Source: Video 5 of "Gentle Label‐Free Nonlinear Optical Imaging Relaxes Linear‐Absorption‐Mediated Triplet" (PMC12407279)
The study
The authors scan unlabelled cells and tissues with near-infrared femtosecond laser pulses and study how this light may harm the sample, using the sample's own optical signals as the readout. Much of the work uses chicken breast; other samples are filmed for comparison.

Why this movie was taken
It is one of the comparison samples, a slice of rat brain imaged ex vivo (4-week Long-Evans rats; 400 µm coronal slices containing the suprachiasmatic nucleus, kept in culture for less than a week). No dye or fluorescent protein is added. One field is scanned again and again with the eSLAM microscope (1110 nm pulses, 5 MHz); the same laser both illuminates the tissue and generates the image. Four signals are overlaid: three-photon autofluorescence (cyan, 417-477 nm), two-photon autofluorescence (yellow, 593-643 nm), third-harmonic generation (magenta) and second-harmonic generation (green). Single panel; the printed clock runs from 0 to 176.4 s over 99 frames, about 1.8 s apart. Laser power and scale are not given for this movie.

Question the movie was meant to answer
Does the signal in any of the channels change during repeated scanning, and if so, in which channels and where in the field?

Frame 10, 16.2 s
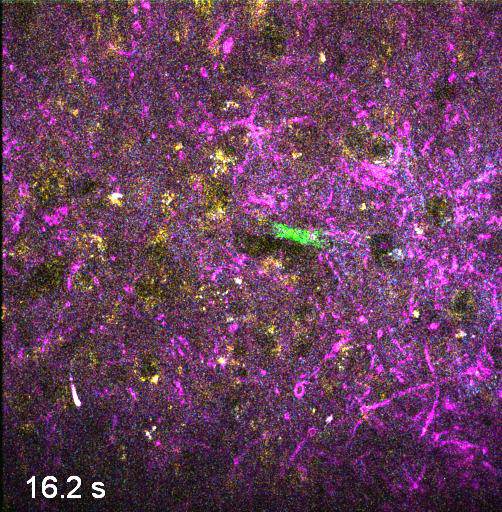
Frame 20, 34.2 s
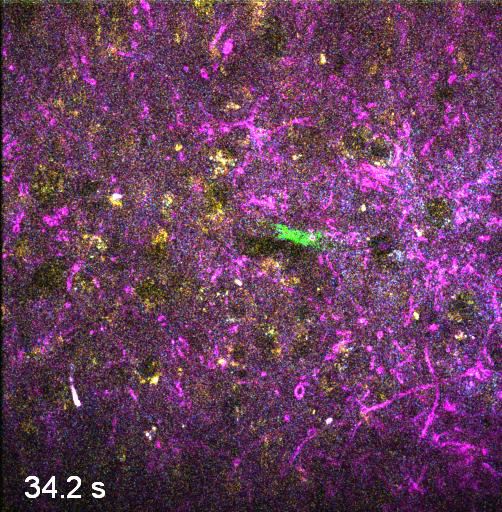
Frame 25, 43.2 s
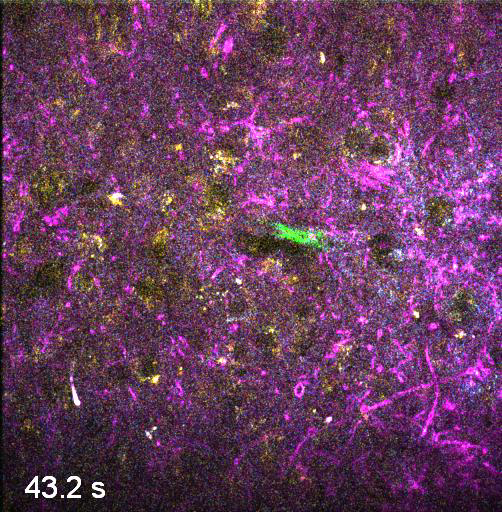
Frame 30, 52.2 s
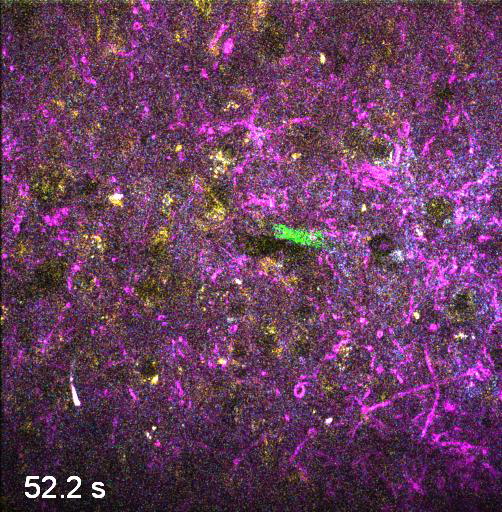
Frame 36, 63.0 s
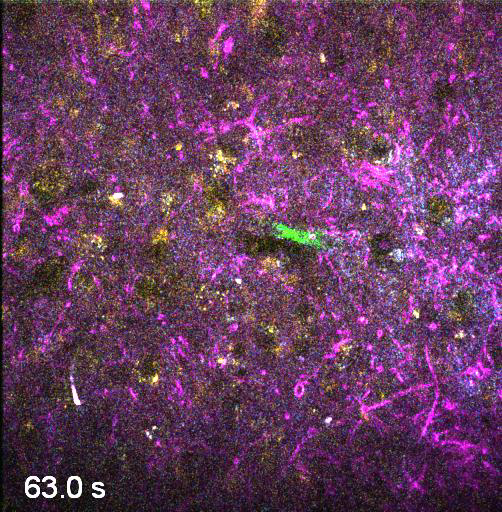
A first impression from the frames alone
Three-photon autofluorescence rises steadily and regionally, with no plateau or burst. Seen: the neuropil that was already brightest in three-photon light keeps gaining, to about 40% above the start in displayed brightness (notes). The vessel surround gains about 20% and the cell-rich side about 13%. The rise is nearly constant per scan, while third-harmonic light falls slightly, so higher laser power or collection gain is unlikely. Inference: each scan adds product (oxidised lipid or protein, or NAD(P)H build-up) at a rate set by local chemistry or local dose. The gradient could mark a real tissue boundary, such as a change in mitochondria-rich or lipid-rich neuropil. An uneven beam is the main alternative.

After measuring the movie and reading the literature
Laser scanning gradually brightens one side of brain
As the laser rescans one living rat brain slice for three minutes, blue three-photon glow climbs steadily by about a third on one side of the view and much less elsewhere; the authors already describe such a rise as a sign of light damage, and why it favours that side is untested.

The tests that would decide the cause, rotating the slice, changing power or measuring lifetimes, cannot be run on this movie. What follows separates what is seen from what is inferred, in one field of one slice.

Seen: an unlabelled rat brain slice was rescanned for three minutes by the laser that makes its image. After separating the overlay colours, three-photon autofluorescence gains 37% on the right, 17% round the vessel, 10% on the cell-rich left and about 5% at top and bottom. Other assumed colours move the right-side figure only between 30 and 37%. The right-side rise is straight (R2 0.989), starts within the first 20 frames and has no burst. Elsewhere the early slope is slow or slightly negative, so 'steady' applies to the right. Third-harmonic light falls, drift is under a pixel and fibre structure persists, slightly less on the right.

Tissue or beam? Blocks matched for starting three-photon signal gain 13 units right, 6 centre, 3 left and under 1 at top; top-right tissue matched for third-harmonic light hardly changes. Position explains more than local signals. The gain forms a repeatable fine mosaic unrelated to where fibres or three-photon light started bright, though dropping saturated pixels weakens that negative. Against beam: right-weighted gain appears in 1 of 3 other movies from this microscope, in red cells by 90th percentile but not by block means, and in 0 of 3 as a percentage. Hamster cells show none, kidney only spots. The paper puts peak irradiance at field centre. I hold uneven irradiance at about 0.5 and a tissue boundary, alone or mixed, at about 0.35.

The general reading, light-made fluorescent product building up while older autofluorescence bleaches, is the paper's own and the likeliest (0.8). Chemical identity is untested.

The source paper reports the effect. The caption says three-photon but not two-photon or third-harmonic light shows it; the text names a central high-irradiance region for the two-photon channel; Table S5 states linear growth; the legend of Fig S7d describes time courses for a circled region and the whole field. Fig S7d itself could not be opened, so it may already show the position. Galli and colleagues reported rising autofluorescence on repeated scanning of mouse brain in 2014. Left over is an off-centre gradient in one field: a sound observation, mostly already explained.

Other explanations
1. Tissue boundary with more photosensitive chemistry on the right, alone or mixed with beam, about 0.35. For: right is richer in THG fibres and 3PAF; gain follows starting 3PAF in 10-px blocks only there (slope 0.49, r 0.55); other eSLAM samples do not show this percentage gradient. Against: tissue matched for THG at top right and bottom right gains only 1-3 units; no fine-scale link to fibres or starting 3PAF (weak). 2. NAD(P)H build-up as the chemical cause, about 0.05: 417-477 nm and falling 2PAF fit, but most 2PAF loss is early and field-wide like bleaching; no lifetime data seen. 3. Slow local focus or swelling change, about 0.07: THG structure correlation is lowest on the right (0.89) and THG falls; against it, drift is under 1 px, gain is uncorrelated with local THG change (r -0.10), and it would not predict a straight line. 4. Display scaling or laser gain, below 0.03: channels and regions move in opposite directions. Items 1 and 3 compete for the gradient; 2 is a rival on chemistry.

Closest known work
PMC12407279 (source, opened): same movie and effect, linear and attributed to irradiance; text places the highest irradiance centrally. PMC4208781 (Galli 2014, passages opened): nearest other paper; autofluorescence rises on repeated multiphoton scanning of mouse brain in vivo, ex vivo and cryosections, power slope 3.17, damage pattern not tied to a cell compartment; differs in two-photon readout, ps pulses and spots. PMC10939229 (Wang 2024, passages opened): same group's photodamage-monitoring SLAM; no brain result in the passages read. PMC5974075 and PMC4128758: search entries only. Left as new: only the measured off-centre gradient in this one field.

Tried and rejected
Drift, saturation, display scaling and colour-table error do not remove the rise. ICA on noise to recover colour tables failed because channels are correlated. Enrichment on THG fibres or bright 3PAF pixels: none at fine scale, with the saturation caveat. Red-cell block means show no clear right bias in gain; 90th percentiles, meant to reduce the effect of cell packing, do; the two disagree, so that support is limited. Red-cell movie holds its last image from about frame 90-100; later frames unused. bioRxiv version PMC10592717 unavailable.

